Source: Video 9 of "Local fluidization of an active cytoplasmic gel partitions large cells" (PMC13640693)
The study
The authors use cycling Xenopus laevis egg extract, a cell-free cytoplasm without a cell cortex, together with Xenopus and medaka embryos, to study how cytoplasm is organised and moved around division.

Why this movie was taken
It belongs to a pair of mechanical tests on microtubule asters. A vertical nitinol needle about 100 µm thick, seen from below as a round object, is placed at an aster's edge and displaced in two 100 µm steps at 10 µm/s. One movie uses actin-intact extract, the other extract with 10 µM latrunculin B, which depolymerises F-actin. The frames do not state the treatment; latrunculin B is likely but unsure. Left: Tau-mCherry (magenta, microtubules). Middle: 1 µm PEG-coated Fluoresbrite YG beads (green), which report local displacement. Right: merge. Frames are about 2.6 s apart; the clock runs from 0:00:00 to 0:01:12. Scale bar 200 µm.

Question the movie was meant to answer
How do an aster and the beads in and around it respond when a needle pulls on the aster's edge?

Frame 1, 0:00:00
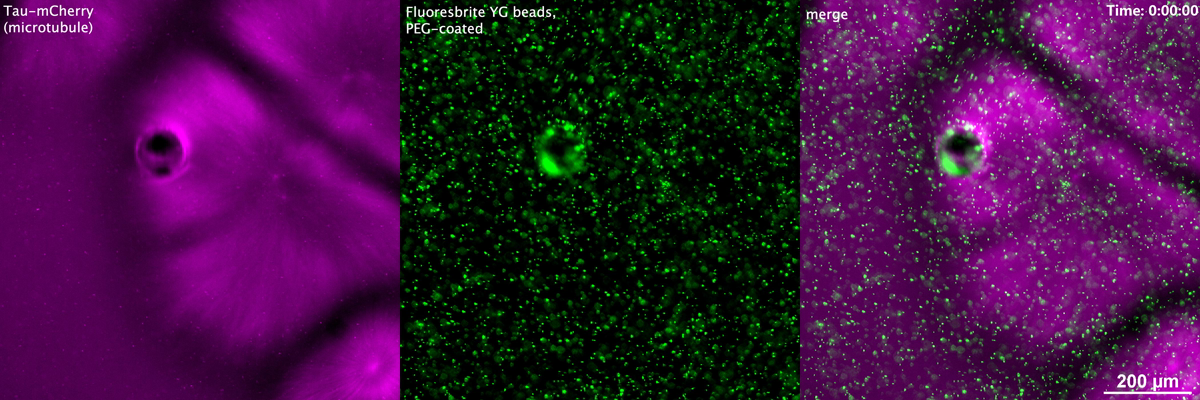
This is undiluted frog egg cytoplasm that has organised itself into cell-sized territories without any cortex or membrane around them. Each territory is a microtubule aster, and Tau-mCherry binding reports where its polymer is. The extract is evidently in interphase: microtubules fan out over hundreds of micrometres from a centre well to one side of the needle, with radial striations clearest in the lobe farthest from it. In this kind of extract, low Cdk1 activity lets asters grow by nucleation and branching away from the centrosome. Where neighbours meet, antiparallel-bundling and pruning factors are known to keep a microtubule-poor zone, which fits the dark lanes here. The side beyond the needle has only diffuse, weak Tau signal, so that edge of the aster appears free of a close neighbour.

Dynein, organelles and, if intact, F-actin can couple this network to the surrounding cytoplasm. The beads are spread through asters and lanes alike, and their PEG coat should limit sticking, so they can report local motion.

The needle sits just inside the aster's edge, with Tau signal brighter along its aster-facing rim, perhaps from slight compaction or from optics. Pulling will test whether the aster moves as a connected gel, stretches, tears or flows. A single frame shows no motion yet, and cannot reveal whether actin is present.

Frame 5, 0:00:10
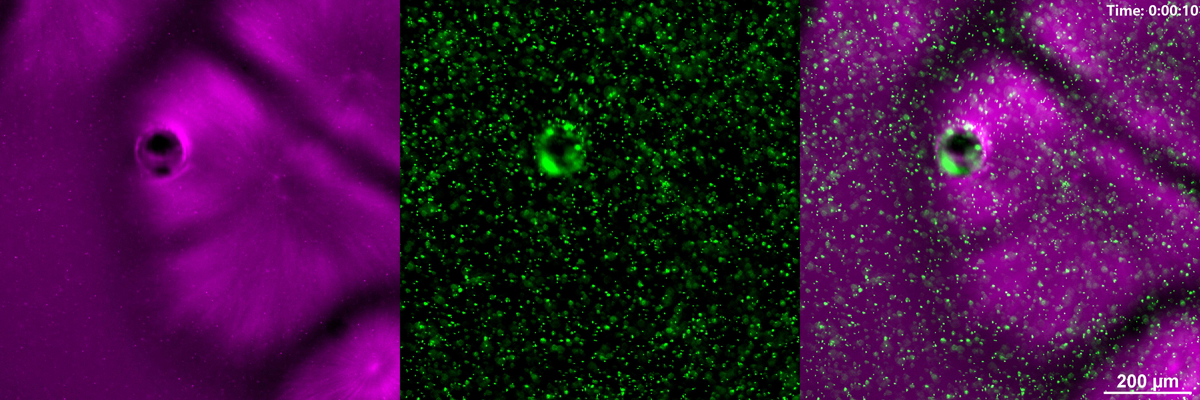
The aster and its surrounding cytoplasm are still at mechanical rest: the needle has not moved, and the Tau-labelled lobes, the dark lanes and the bead pattern keep their places. A few beads beside the needle look briefly smeared at about 5 s, but they show no lasting displacement, so I would not read this as flow.

These ten seconds therefore serve as the baseline. With no bulk drift or contraction visible at this scale, later coordinated bead movement can more safely be attributed to the pull. The stillness does not mean the microtubules are static. In egg extract, plus ends typically grow at tens of micrometres per minute, so individual filaments could gain or lose several micrometres here while the dense network looks unchanged. Nor does it reveal the actin state, because slow actomyosin contraction could go unnoticed over so short a time. The brighter Tau rim facing the aster also persists, so it was not created by a pull in this movie.

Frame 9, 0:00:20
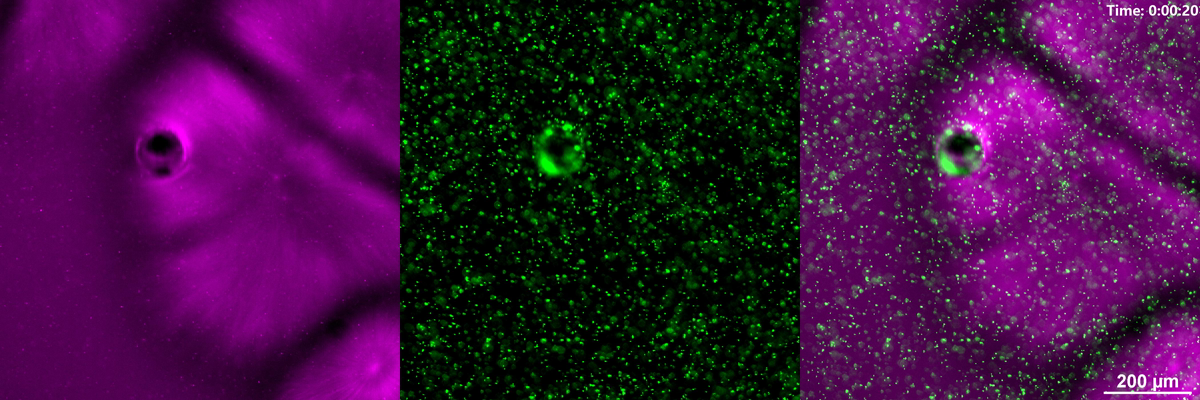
The aster and its surroundings remain at rest: the needle has not been displaced, and the Tau-labelled lobes, microtubule-poor lanes and bead pattern still match those at 10 s. Beads close to the needle smear briefly at about 12 and 18 s but are back in place by 20 s. Slight needle vibration or scan timing could explain this, and it is too small and short-lived to count as a mechanical response.

The cytoplasm around the needle shows no visible creep toward or away from it. Any stress left from insertion has therefore probably relaxed, or is balanced well enough not to move the network on this timescale. The quiet baseline now covers 20 s, longer than the 10 s one 100 µm step should take, so slow background drift would be a poor explanation for large bead movements during the pull. Rest still cannot distinguish intact from depolymerised actin.

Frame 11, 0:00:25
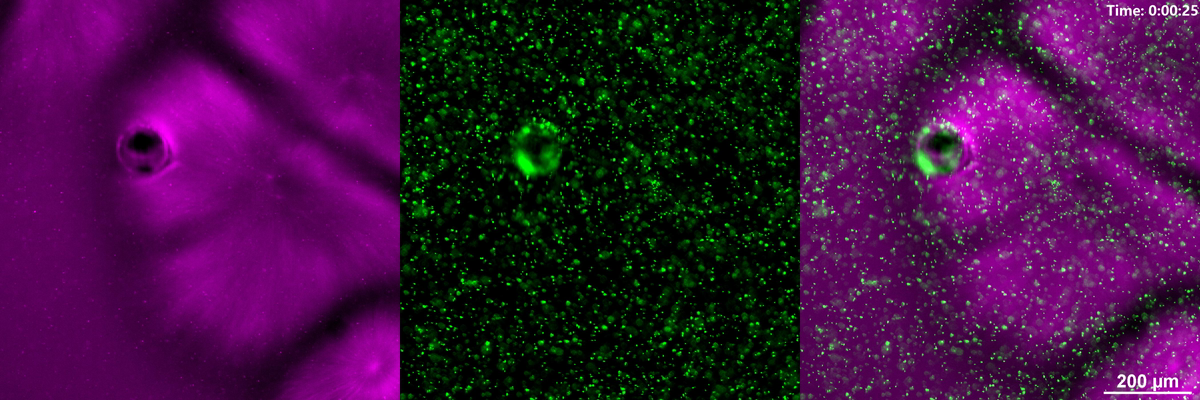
The first pull has begun, and the aster is following it as a deformable body. The needle moves about 40 µm outward, away from the aster's centre. The near lobe shifts with it, and a bead cluster close to the centre, over 200 µm away, moves the same way by roughly half as much. Displacement therefore travels far but fades with distance, so the aster is stretching as well as translating. The centre of the aster across the lower microtubule-poor lane stays put.

The weakly labelled cytoplasm ahead of the needle, outside this aster, moves about as far as aster cytoplasm at a similar distance behind it. Long reach alone therefore does not show that the microtubule network carries the load; a viscous or elastic cytoplasm dragged as a whole could do the same. Entangled microtubules and organelles may still contribute, as may F-actin if it is intact.

A faint Tau-poor crescent opens at the needle's trailing face, perhaps early local thinning or detachment, while the lobe shows no larger tear. Around 23 s, as the needle starts to move, nearby beads streak roughly across the pull direction, then look sharp at 25 s; a jolt or vibration of the needle explains this better than sustained flow.

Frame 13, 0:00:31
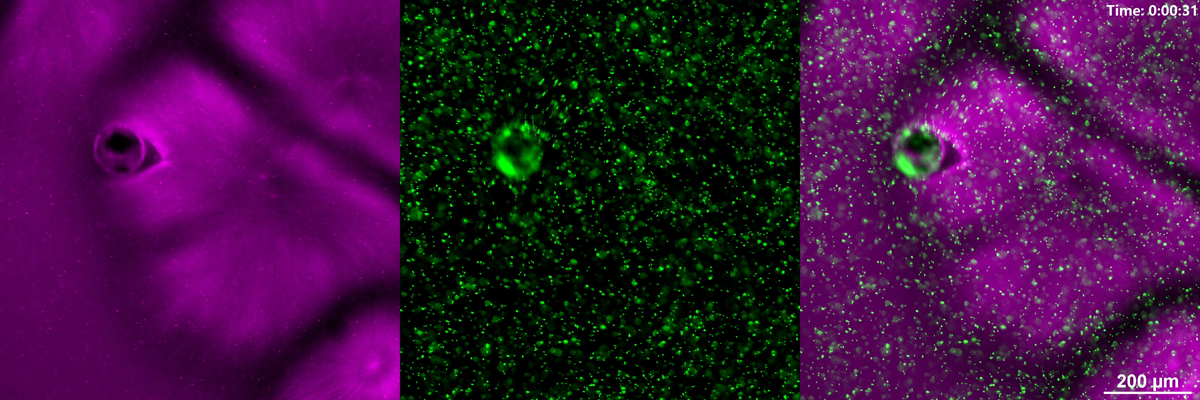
The aster's edge is now separating from the needle, while the rest of the aster keeps being drawn outward. The needle advances about another 50 µm, close to the end of its first 100 µm step. The earlier faint crescent widens into a sharp wedge without Tau or visible beads, so local detachment explains it better than thinning.

The network at the wedge's tip moves much less than the needle. The bead cluster near the aster's centre and the Tau-bright centre itself advance only about 10–15 µm, a smaller share than before. Transmission has weakened but not failed, probably because cytoplasm still grips the needle's flanks and is dragged beside it. Beads ahead of it are pushed along too.

The Tau-bright walls converging on the wedge may be compacted or aligned microtubules. The wedge probably opened because cytoplasm refilled the wake too slowly, implying solid-like resistance over seconds; its contents are unknown. The neighbouring aster centre still barely moves. Actin's role remains unresolved.

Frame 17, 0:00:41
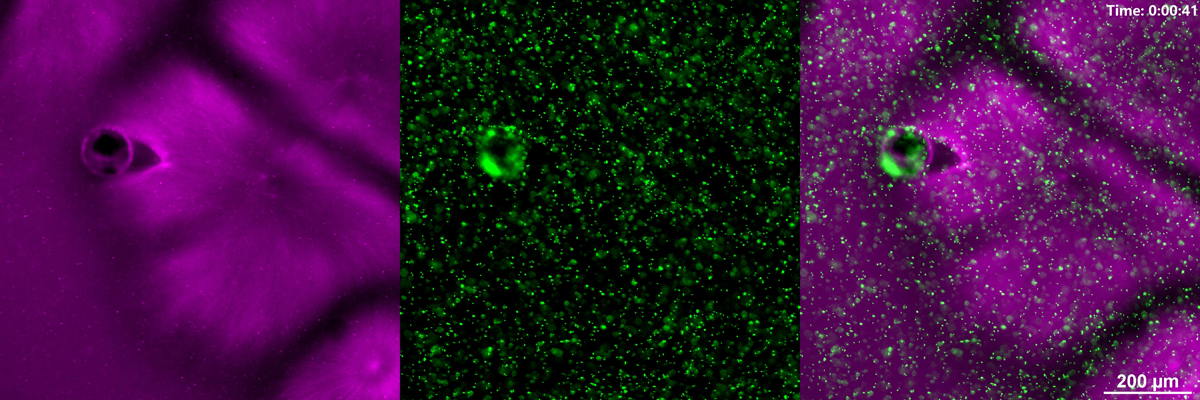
The aster springs back slightly during a pause of about 7 s, then follows the second pull only partly. The needle stays almost still from 31 to about 38 s, yet the aster's centre and the beads around it slip back by about 2–4 µm, most of it within the first few seconds. The wedge's tip retreats with them, so the Tau-poor wedge lengthens a little instead of closing. Some of the imposed strain was therefore elastic, while the rest is either lasting or still held by the needle. Surrounding cytoplasm does not readily flow into the gap, which strengthens the case for slow refilling.

By 41 s the needle has moved another 25 µm outward. The wedge lengthens behind it as its tip follows by only about 9 µm, and the aster's centre follows by about 4 µm. Beads just ahead of the needle are pushed much farther, about 10–20 µm. Contact at the flanks and front still transmits force, but the gap removes direct pull from the trailing face. A cytoplasm that partly recoils and leaves an open gap behaves like a soft solid that can tear; whether F-actin is part of that solid cannot be told here.

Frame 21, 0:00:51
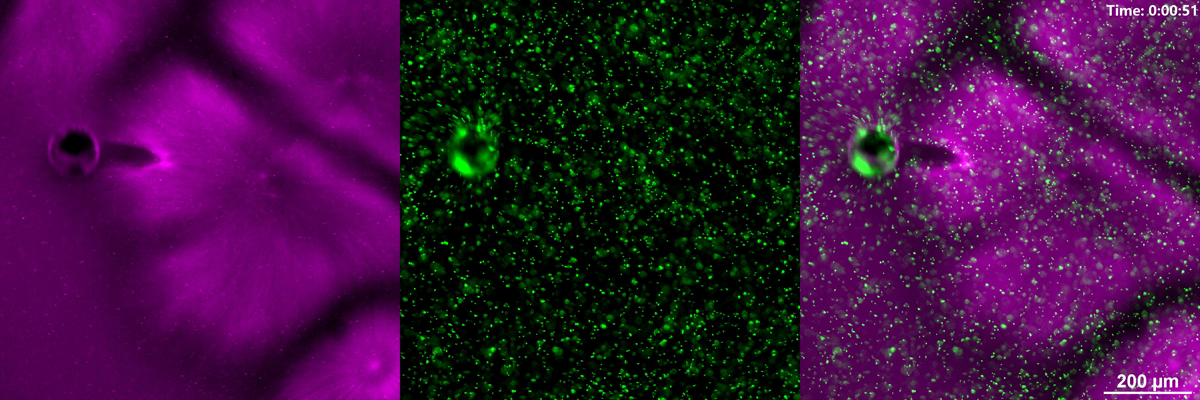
The aster has largely uncoupled from the needle, stays behind as the second pull finishes, and starts to spring back once it stops. The needle travels another 75 µm and stops by about 49 s, yet the aster's centre and most beads within the lobes move only about 4 µm outward. Displacement therefore no longer spreads far through the aster, unlike in the first step. Between 49 and 51 s the centre and the beads around it return by about 3–6 µm while the needle is parked, so the aster was still under elastic tension.

The torn wake changes from a broad wedge into a longer, narrower slot. Its inner end stays nearly fixed in the aster, and its walls draw together, with a brighter Tau focus where they meet, probably compacted microtubules. Cytoplasm can thus close in from the sides within seconds, though not fast enough to erase the gap. Partial relaxation of the stretched flanks, released as the needle leaves, could do this as well as viscous inflow, and the recoil favours relaxation.

Bead streaks persist after the needle stops, so vibration remains likelier than flow. Tearing with recoil shows a cytoplasm that is elastic but breakable; it does not reveal the actin state.

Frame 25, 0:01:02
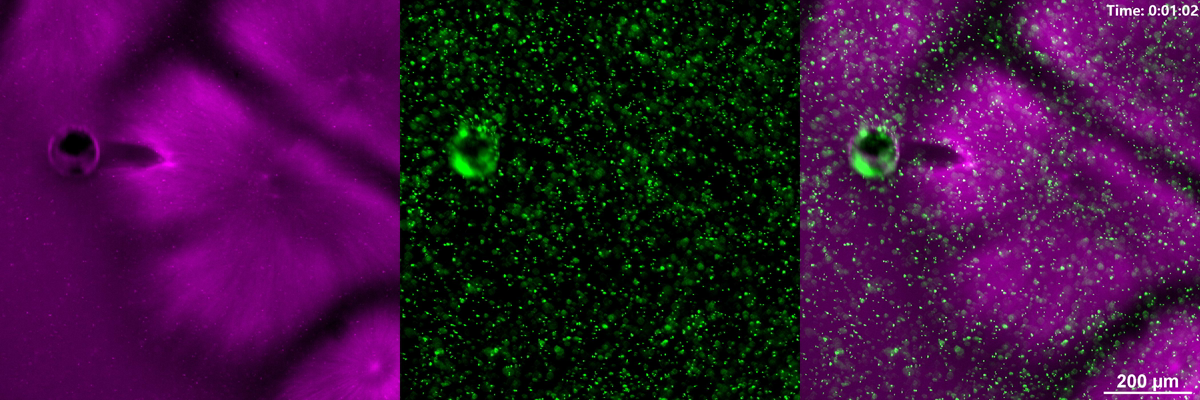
The aster recoils slowly while the needle is parked, so part of its strain was elastic. Between 51 and 62 s the aster's centre slips back by about 5 µm and the slot's inner end by about 9 µm toward the pre-pull positions, slowing as they go. Beads around the needle, including those ahead of it, shift the same way, while the neighbouring aster centre moves only 1–2 µm, so drift explains little of this. A recoil lasting about ten seconds suggests a viscoelastic network whose return is slowed by drag from the surrounding fluid. Most of the displacement remains, however, so much of the deformation is lasting on this timescale.

The slot lengthens by roughly 10 µm as its inner end retreats, keeps its width along the middle, and still lacks both Tau signal and most beads. It is therefore probably a gap in the cytoplasm rather than only a microtubule-free patch. Its walls stopped approaching when the needle did, which makes steady viscous inflow less likely than relaxation or drag during the pull. Microtubule regrowth would add only a few micrometres here, and only if cytoplasm filled the slot.

Streaks beside the needle vary from moment to moment, fitting residual vibration. Actin's state remains unresolved.

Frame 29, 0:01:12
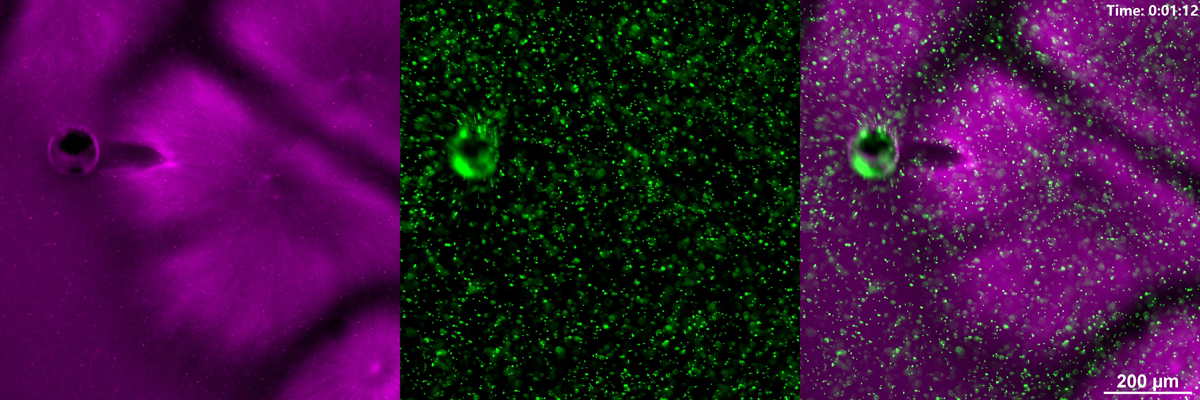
The aster's recoil has almost run out, and it keeps its torn shape to the end of the movie, about 23 s after the needle stopped. Over the last ten seconds the centre moves back only 1 µm or so and the slot's inner end 2–3 µm, close to the slow background drift. Since the needle stopped, the centre has recovered about 10 µm of its 32 µm displacement, part of it drift, so most of the deformation is lasting on this timescale. The slot does not refill, and the bright Tau focus stays at its inner end, slightly dimmer.

Beads around the needle streak along radial lines at 65 s, are sharp again by 67 s, and streak more weakly at 72 s. Purely sideways vibration should give parallel streaks, so brief up-and-down needle motion is likelier. The cytoplasm there apparently recovers from small, brief strains, although it tore under the large pull.

Overall, the aster first followed the needle, then tore locally, was largely left behind and partly sprang back. This is how a soft, breakable elastic gel behaves. Weak cohesion after F-actin loss could explain the tear, but elastic recoil and an open gap fit an intact actin gel at least as well.

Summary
In frog egg extract, microtubule asters organise cytoplasm into territories hundreds of micrometres wide, separated by microtubule-poor lanes, without cell boundaries. Entangled microtubules and organelles, plus F-actin if intact, are thought to make each territory a deformable gel (PMC7759381). For about 20 s the aster, needle and beads stayed at rest. By 25 s the needle had moved about 40 µm outward; the near lobe followed, and beads over 200 µm away moved about half as far, as did cytoplasm ahead of the needle. By 31 s a wedge lacking Tau and beads had opened behind the needle, and the aster's share of the motion fell. During the pause to about 38 s the aster slipped back by 2–4 µm. In the second step, finished by about 49 s, the aster was largely left behind and the wedge became a narrow slot. The aster's centre then recoiled by about 10 µm of 32 µm, part of it drift, mostly within ten seconds. The slot lengthened and stayed open to 1:12.

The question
The movie answers it clearly for displacement, but only partly for mechanism. At first the aster and its beads follow the needle, with motion fading over distance (25 s). The network then separates behind the needle (31 s). The aster's centre follows about 35–40% of the needle's motion at first, about 16% as the second step begins, and almost none by its end (46–49 s). Beads just ahead of the needle are still pushed 10–20 µm early in that step. The aster recoils slowly once the needle is parked, but most of its displacement persists. The response is therefore viscoelastic with local tearing. In the paper's other needle movie, the aster stretches without an open tear, follows through both steps, and barely recoils. Neither movie names its treatment, so the pair shows two different mechanical states but not which one lacks F-actin.

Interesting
1. The aster's following weakens as the gap opens between 25 and 31 s, and is almost lost by 46 s. This could mark a yield strain or failure of needle adhesion; I am confident of the loss, not its cause. Varying pull speed and needle coating, while measuring force, would separate these.

2. The aster recoils over about ten seconds while the slot stays open. An elastic network, perhaps containing F-actin, may pull the torn edge back and resist refilling, although surface effects at the chamber or held flanks could contribute. I am confident of the recoil and the persistence, less so of their cause. Repeating the pull with labelled F-actin, with and without latrunculin, would test actin's part; dextran and z-stacks would show whether the slot holds fluid and spans the chamber's depth.

3. Tau brightens at the slot's inner end and stays bright, dimming slightly. Microtubules may be compacted or aligned there; Tau redistribution or optics could also explain it. I am moderately confident in the brightening, unsure of its cause. Polarisation microscopy, labelled tubulin and EB1 tracking would distinguish alignment, density and new growth.

